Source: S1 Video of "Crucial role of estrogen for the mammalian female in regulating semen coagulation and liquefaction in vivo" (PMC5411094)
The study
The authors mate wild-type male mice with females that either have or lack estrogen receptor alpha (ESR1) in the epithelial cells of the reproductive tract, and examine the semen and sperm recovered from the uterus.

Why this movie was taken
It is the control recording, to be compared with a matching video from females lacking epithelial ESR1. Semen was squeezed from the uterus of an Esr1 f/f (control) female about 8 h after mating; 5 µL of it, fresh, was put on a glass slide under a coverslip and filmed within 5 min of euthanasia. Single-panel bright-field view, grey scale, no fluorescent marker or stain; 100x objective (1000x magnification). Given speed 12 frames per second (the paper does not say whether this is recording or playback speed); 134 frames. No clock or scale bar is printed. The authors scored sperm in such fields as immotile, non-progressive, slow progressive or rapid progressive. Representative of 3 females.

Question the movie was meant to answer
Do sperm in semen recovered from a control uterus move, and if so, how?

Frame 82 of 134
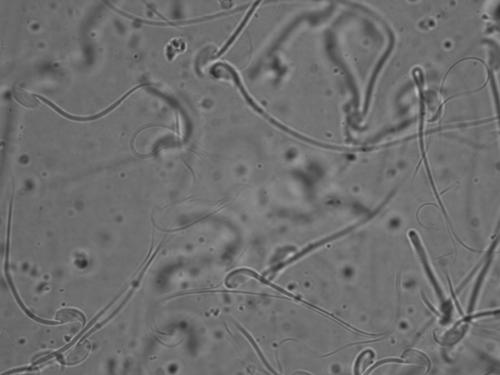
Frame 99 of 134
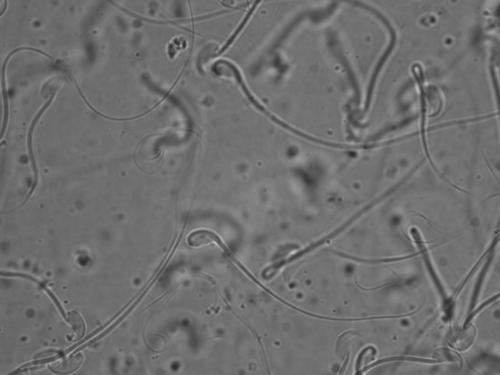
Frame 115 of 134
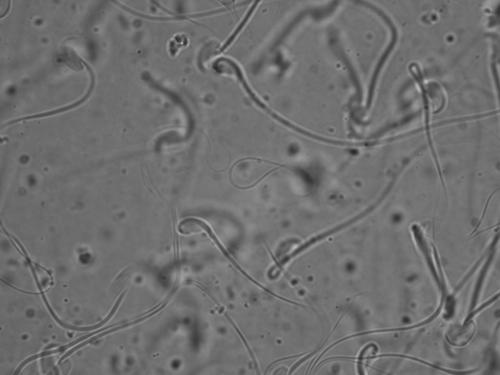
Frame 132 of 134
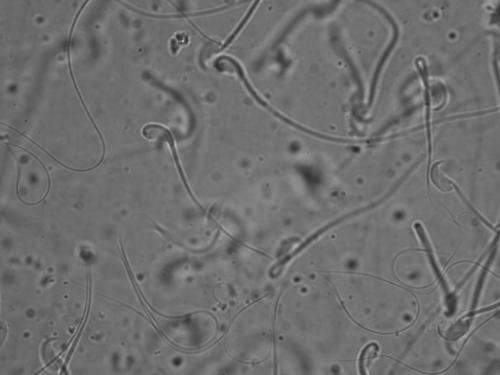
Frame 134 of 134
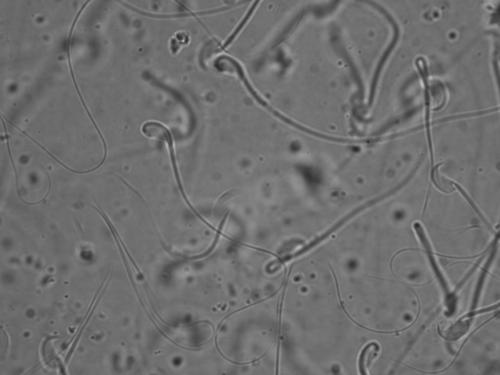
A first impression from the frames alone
Flagellar bends stay fixed in the laboratory frame while the cell slides through them. Seen: from frame 99 to 111 the swimmer's trailing flagellum keeps almost the same curved track while the cell moves on along it. From frame 126 to 134 the outer edge of a large teardrop-shaped tail loop also stays nearly in place. The notes saw a stationary crest in the left swimmer (frames 66 to 82), so this recurs in different cells. Established: in a simple watery fluid, bends slip backward considerably as the cell advances, and slip is reduced in viscous or structured media and near walls. Inference: the uterine semen or the glass may give unusually efficient, snake-like progression.

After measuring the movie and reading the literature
Sperm tail bends briefly hold nearly still
Some mouse sperm tail bends stay almost still for about a second of movie while the tail slides through them, but one bend in the mutant semen did the same while its head stood still, so a standing bend is not proof of efficient snake-like swimming.

The question is whether sperm tails hold their bends still in space while the cell slides through, as a crawling worm does, and whether uterine semen makes this unusually efficient. The medium, the height above the glass and dilution cannot be tested in these movies, and two tests that can be run came out against the snake-like reading.

Standing bends are real. After removing a steady drift I examined four control events, all chosen because they looked fixed. In the cell passing the hairpin-folded sperm, the trough keeps its track to 1-2.4 px rms over frames 101-112. The teardrop loop's edge is fixed in frames 127-134, after sweeping outward at up to 13 px per frame; its owner's head appears to be off frame. A third cell keeps one bend nearly fixed but its other bend moves about 8 px per frame. Only in the fourth, the left cell, could I compare speeds: it advances at 0.73-0.88 of the speed of the bend along its tail in two half-waves, 0.58 in one short step. That is low slip, in one cell.

The first adverse test is track following. The left cell's tail moves sideways by up to 16 px rms in six frames against 37 px of neck travel. In the hairpin event the tail drawn through the fixed trough largely feeds a loop that lengthens from 316 to 353 px in three frames, rather than simply following the head. The second is the non-travelling cell. In the mutant movie one cell's head is still for 28 frames, yet its bend passes along the tail at 2.73 px per frame while the apex moves only about 0.45. A standing bend therefore does not show efficient travel. I first thought the left cell also gave a long example, but its head is halted only in frames 84-88 and then leaves the frame.

The plainest account is slow, large beating beside glass and stuck cells, with low slip at times. The cause is untested: wall, contact and fluid all remain. The paper calls control semen watery and it fills a capillary quickly, which argues against a gel, though viscosity at the tails was not measured.

The paper gives motility classes only; Figs 1 and 6 and both supplementary tables contain no tail kinematics. The nearest paper I opened describes slither swimming against glass, and transient tethering of mouse sperm is also published. What is left is one slip value for one mouse cell. Its worth is low until many unselected cells are traced at known height and viscosity.

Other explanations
1. Uterine fluid gives unusually efficient snake-like progression. For: V/c 0.73-0.88 in 1 cell, 2 half-waves; cell A's trough track fixed. Against: sideways sweep, swelling loop in cell A, loop T's 8-13 px/frame motion before it stops, cell U's left bend moving about 8 px/frame, standing bend with a still head in the mutant; control semen described as watery and filling a capillary in about 2 min. Probability 0.10.

2. Bends pinned by contact with stuck cells. For: cell A and cell U cross stuck cells, the left crest and the mutant bend lie beside other cells. Against: left cell's trough and loop T's right edge have no visible body there. Probability as sole cause 0.13.

3. Stroboscopic aliasing or unstated frame interval. For: paper does not say whether 12 frames/s is recording or playback. Against: sharp, continuous proximal shapes over 10-20 frames. Probability 0.05.

4. Drift or tracing error alone. Against: drift removed in both movies; same method reports moving bends. Probability 0.02.

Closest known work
Nearest opened: PMC4667638 (passages), bull and human sperm 'slither' in a plane within 1 µm of glass, bull even in raw semen. Same: tail confined beside glass. Differs: bull sperm go about 50% slower, human about 50% faster, no bend slip in the passages read, no mouse. Left as new: a bend-slip number for one mouse cell in uterine semen.
PMC4354980 (passages): mouse sperm tether transiently to surfaces or cells. Same: stalls. Differs: buffer, no slip.
PMC5134015 (passages): simulation; cites very slow beat with proximal bending suppressed in viscous medium. Differs: here proximal bends are large.
PMC10063217 (passages): model of human waveform against viscosity.
Smith et al. 2009 (bend propagation and viscosity, human) is probably closer; only its citation was seen, in PMC10722207 (opened). C. elegans crawling: PMC4277086, abstract only.

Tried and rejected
Left cell as a long head-stalled control: rejected after zooming, since the head is halted only in f84-88 and then leaves the frame. Cell U as a further fully fixed case: rejected, its left bend moves. V/c for cell A and loop T: not measurable. Filament width at the frame edge for loop T: too noisy. First drift estimate used black frame 1, redone. Two scripts failed.

